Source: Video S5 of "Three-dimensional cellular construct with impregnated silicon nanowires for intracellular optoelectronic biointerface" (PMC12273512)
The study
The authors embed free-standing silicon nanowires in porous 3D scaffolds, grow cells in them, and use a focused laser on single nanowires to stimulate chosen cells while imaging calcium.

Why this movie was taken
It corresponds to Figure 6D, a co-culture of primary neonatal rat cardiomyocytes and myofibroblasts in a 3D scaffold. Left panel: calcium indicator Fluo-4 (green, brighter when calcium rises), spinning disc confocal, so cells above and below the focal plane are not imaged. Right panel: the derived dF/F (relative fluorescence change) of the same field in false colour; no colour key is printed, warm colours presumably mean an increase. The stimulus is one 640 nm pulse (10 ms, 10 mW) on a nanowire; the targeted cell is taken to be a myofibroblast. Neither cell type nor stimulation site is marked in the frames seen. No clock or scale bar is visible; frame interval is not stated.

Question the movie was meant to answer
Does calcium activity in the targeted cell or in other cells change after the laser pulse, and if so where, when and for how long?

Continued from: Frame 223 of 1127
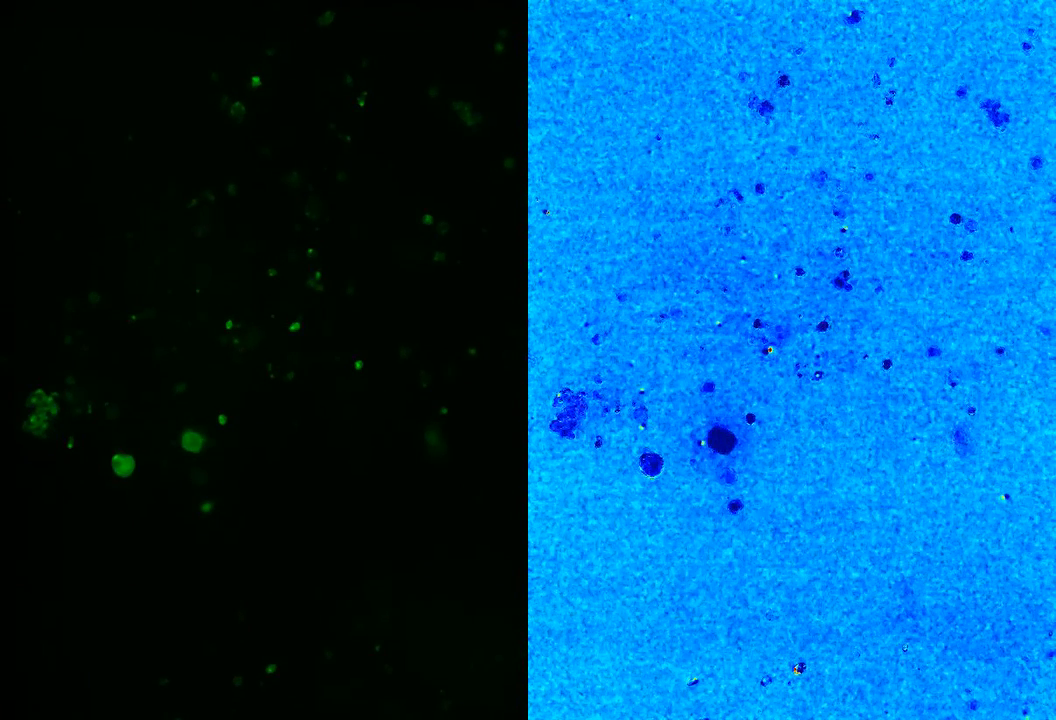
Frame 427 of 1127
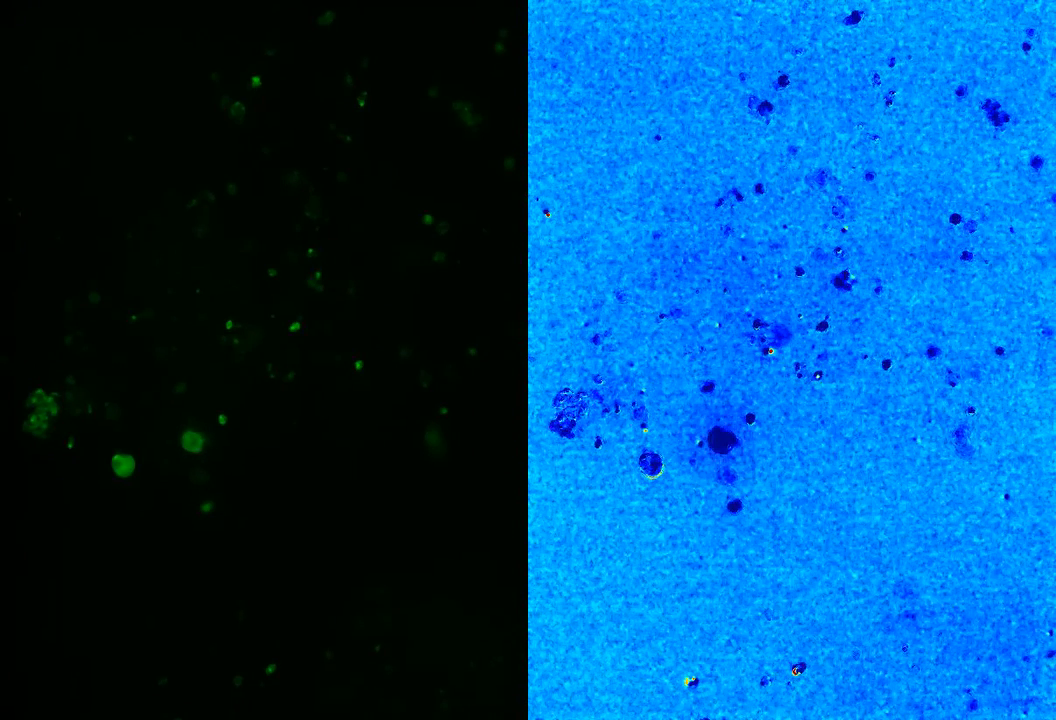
The round cell now cycles faster, with no sign that its stores are running down. It releases calcium six times after frame 223, near frames 245, 275, 299, 333, 366 and 396, and a seventh release is well under way at frame 427. The waits are mostly 30–34 frames, with a shortest of about 24, against 37–48 earlier. With less time between releases, Fluo-4 does not fall as low before the next one, so each release starts while some calcium is still being cleared. The trigger is therefore probably the reloaded store or recovered release channels, rather than cytoplasmic calcium reaching a fixed low level. The peaks do not shrink.

Faster store refilling, more IP3 or more excitable release channels could shorten the wait. The laser or imaging light could too, but nothing in the frames marks a pulse. The side away from the bright neighbour still leads and the interior still lags.

The bright neighbour's edge now carries a raised crescent that stays constant through the round cell's transients, which fits its slight displacement rather than calcium. The neighbour, cluster and small bodies sometimes brighten a few per cent together, so that is illumination or focus. No other cell follows the rhythm, so coupling is not evident.

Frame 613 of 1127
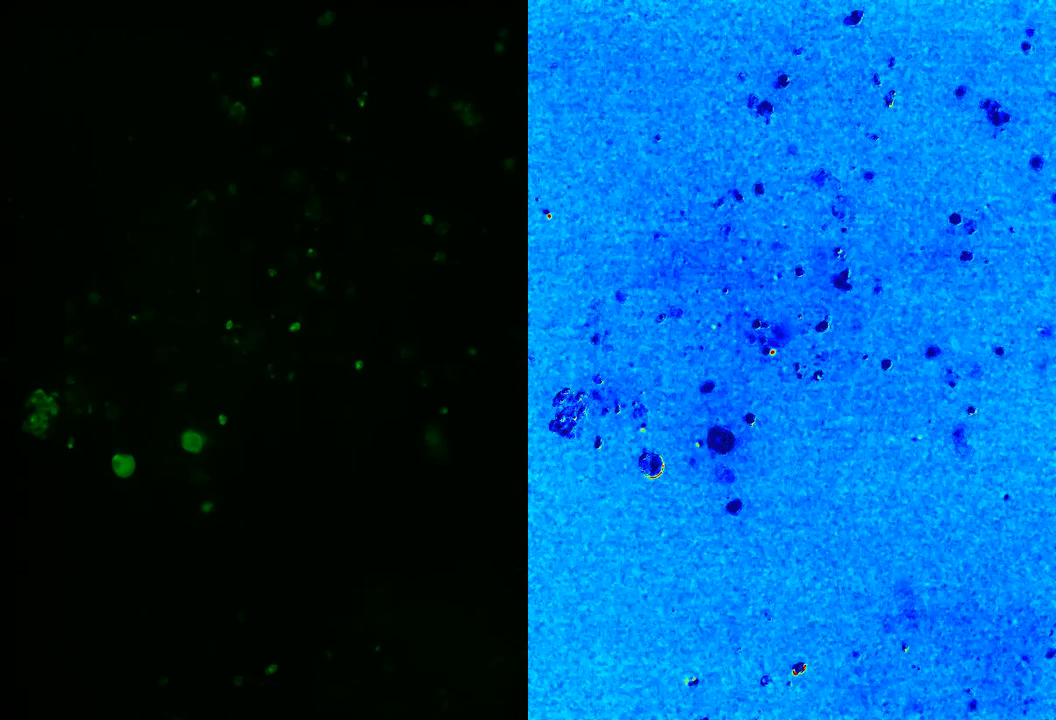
The round cell is still a working calcium oscillator well past the middle of the recording. Since frame 427 it completes the rise then under way and releases again near frames 461, 493, 528, 566 and 601. The waits lengthen slightly, from about 32 to between 35 and 38 frames, so the fast pace eases gradually and Fluo-4 again falls a little lower between releases. In the latest cycle, clearance runs through frames 586–595, release rises through frame 601, and the cell holds its peak until about frame 609. At frame 613 it has only begun to clear, even though most of its dF/F already reads below background.

Release still begins at the edge away from the bright neighbour, which rises well above baseline despite bleaching. This favours a persistent, highly excitable release site, with SERCA reloading the store between events. The stable outline and repeated recovery argue against lasting membrane damage.

The neighbour's crescent stays unchanged throughout the cycle. A brief brightening near frame 452 is shared by the neighbour, cluster and small bodies, so it is not a calcium signal. Coupling is not evident, and no laser-triggered change can be identified.

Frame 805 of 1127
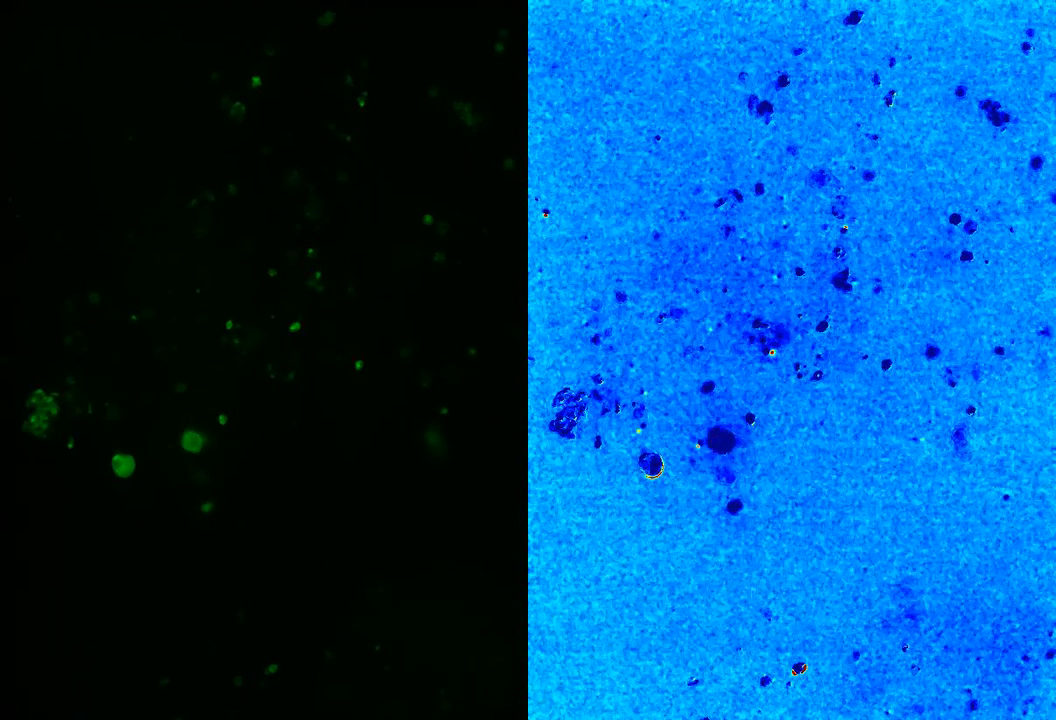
The round cell is still oscillating its calcium, but less regularly. It releases near frames 642, 681, 714, 757 and 792, with waits of about 41, 39, 33, 43 and 35 frames. Its stores, pumps and release machinery therefore remain functional late in the recording, but the pace is not fixed. Longer waits again let Fluo-4 fall lower before the next release.

In the last cycle Fluo-4 is lowest near frame 787, rises through frames 791–795, and holds its peak until about frame 801. The halo shrinking by frame 791 is the rise of the release itself, hidden inside the cell by the clipped dF/F. At frame 805 about a third of the calcium signal has been cleared, although the whole cell already sits at the dF/F floor. The edge away from the neighbour is again strongest during release and falls ahead of the interior.

Only that edge clearly exceeds the dF/F baseline. Fluo-4 peaks are almost as bright as at mid-recording, so release has not clearly weakened.

The bright neighbour's crescent persists unchanged through the cycle, and the cluster stays low. Neither coupling nor a laser-triggered change is evident.

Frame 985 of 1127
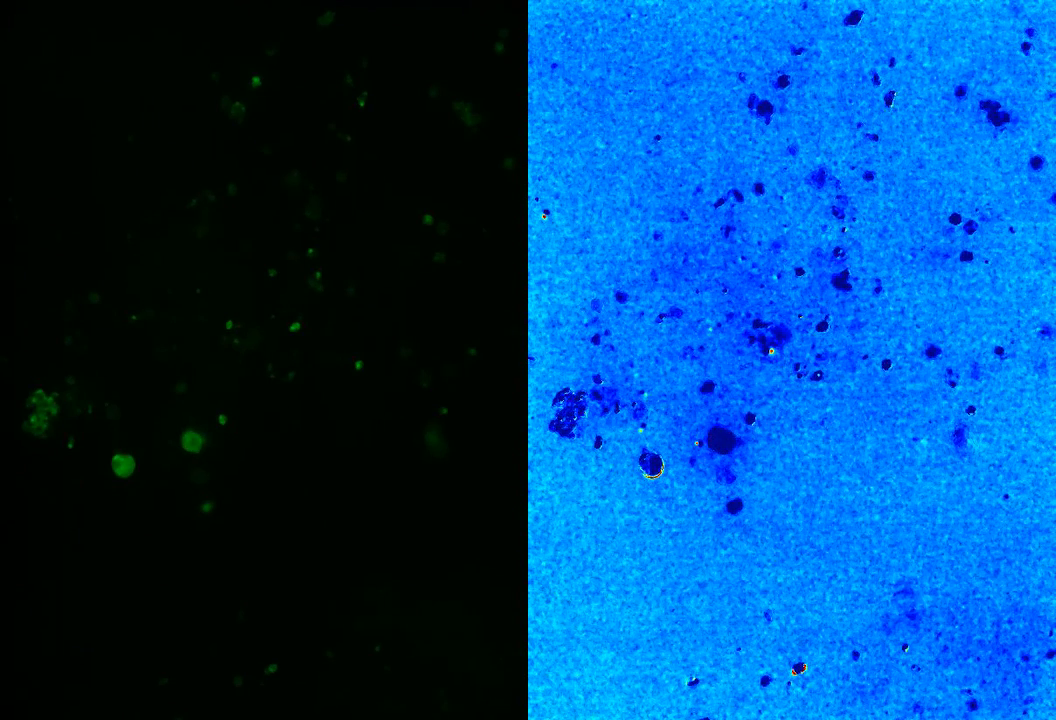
The round cell keeps oscillating with an uneven wait, so store refilling, release and clearance are all still working near the end of the recording. It releases near frames 826, 867, 907, 937 and 972, with waits of about 34, 41, 40, 30 and 35 frames. Such variation fits a release system that fires when the store and channels are ready, with some chance in the timing, rather than a strict clock.

In the last cycle Fluo-4 is lowest near frame 967, is already rising at frame 971, and holds its peak from about frame 975 to 981. By frame 985 a little under half of the rise has been cleared, while the clipped dF/F already shows the whole cell at its floor.

The edge away from the bright neighbour still leads. It rises only modestly above background in dF/F at frame 976, but the cell's Fluo-4 peak is within a few per cent of its mid-recording level, so release is not clearly smaller.

Persistent cycling points to an intrinsic oscillator rather than a single laser response, though an effect on its pace cannot be excluded. The bright neighbour's crescent and the cluster ignore the cycle, so coupling is still not evident.

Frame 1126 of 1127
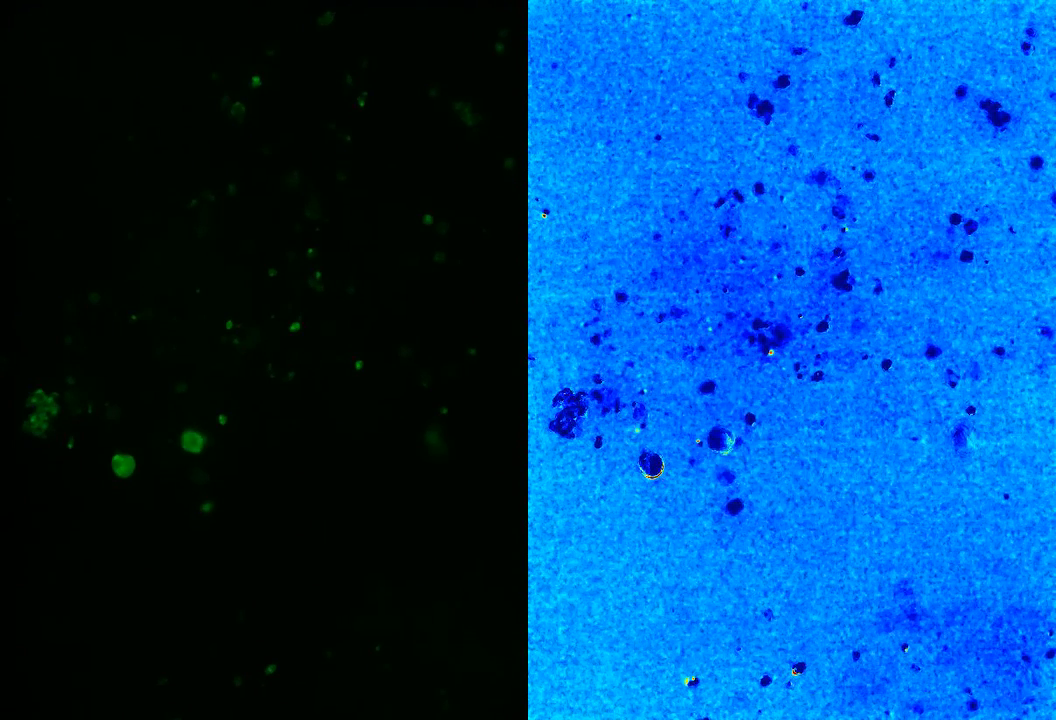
The round cell ends the recording at or near the top of another calcium release, so its oscillator is still running. Since frame 985 it has released near frames 1001, 1047, 1083 and 1120, with waits of about 29, 46, 36 and 37 frames. One of its shortest waits is followed by one of its longest, so the pace is irregular. After the release near frame 1083, clearance is only beginning at frame 1095, although dF/F is then already at its floor; Fluo-4 reaches its lowest level at about frame 1117. It then rises by about 70% within eight frames. At frame 1126 the edge away from the bright neighbour is above background in dF/F, while the interior reads low against the early baseline.

The shrinking of the halo between frames 1117 and 1121 is the upstroke itself. The cell shows no long, slow rise beforehand, so there is little sign of a pacemaker-like foot, and release seems to start sharply once the site is ready. Repeated store cycling does not identify the cell as a cardiomyocyte or myofibroblast.

The neighbour's crescent and the cluster do not follow the cycle; the few-per-cent brightening of all objects in the last frames is shared, so it is not spread. Activity stays in one cell, and no change can be assigned to the unmarked laser pulse.

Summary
One round cell in this co-culture repeatedly releases and clears calcium, while no other visible cell shows a convincing transient. It is already near the top of a transient at frame 1, clears it by about frames 31–35, and releases again around frame 38. Thirty-one releases are seen to start, the last near frame 1120. In a typical event Fluo-4 rises by about 60% in roughly five frames, stays near its peak for about seven, and falls smoothly over about fifteen to twenty more. SERCA probably refills the store until release channels fire again, with membrane pumps helping clearance. The interior on the neighbour's side drains about five frames after the opposite edge and is probably the nucleus; in rat ventricular myocytes, nuclear calcium also decays more slowly than cytoplasmic calcium [PMC6373492].

The oscillator is durable but irregular. Waits are 37–48 frames until about frame 209, mostly 30–36 (shortest 24) until about frame 530, then 29–46; the average is 36. The dF/F panel makes the transients look briefer than they are, because its baseline best matches about the first eleven frames, when this cell was active, and its display clips most of the later swing. Other cells mostly dim slowly, through bleaching and slight drift.

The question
The movie answers this partly. It shows where and when calcium changes: in one round cell, from frame 1 to frame 1127, each transient lasting about 15 frames at half height (for example, about frames 38–54) within a cycle of roughly 36. When the other objects are averaged around the cell's releases, the bright neighbour, cluster and nearest small bodies show no matching rise, so there is no convincing spread. The neighbour's crescent persists regardless of the cycle (frames 613 and 1126) and fits a very small displacement.

It does not show whether the laser caused anything. The pulse time, target and cell types are unmarked, and the cell is already active at frame 1. If the baseline frames are pre-stimulus, activity preceded the pulse, but this is not stated. A pulse before or at the start could instead have triggered the series. The faster pace after about frame 209 could be a response, but spontaneous drift is equally possible. In companion Video S4 a quiet spindle-shaped cell brightens abruptly by about half, near frame 82, and stays high; nothing like that onset appears here. Time in seconds is unknown.

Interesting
First, the pace slows, quickens, then becomes variable, and shorter waits go with a higher calcium level just before release, while peaks hardly change. Earlier firing simply leaves less time for clearance, so a fixed low calcium level is probably not the trigger. Changing store refilling, IP3 level or channel sensitivity, or an effect of light, could set the wait. I am confident in the variation, not the cause. Logged pulses, unstimulated controls, and ryanodine-receptor, IP3-receptor or SERCA blockers would separate these. Oscillation alone does not make the cell a cardiomyocyte: human cardiac stromal cells also oscillate spontaneously, through IP3 receptors and SERCA refilling [PMC9652790].

Second, the same edge leads in the event average and in most releases, by less than one frame relative to the interior, suggesting a fixed excitable release site or a nearby nanowire. Confidence is moderate: a lead this short is finer than the sampling of single events, although both edges brighten, which argues against simple displacement. Faster, motion-corrected ratiometric imaging with nanowires and release channels labelled would test this.

Third, the oscillator appears isolated despite nearby cells, although myofibroblasts can couple to rat cardiomyocytes through connexin-43 in other cultures [PMC10920281]. It may lack functional gap junctions or cell contact, or its neighbours may be unresponsive or dead. Confidence is moderate in the focal plane and low beyond it. Volumetric imaging, viability and cell-type stains, connexin-43 labelling and dye transfer would help.

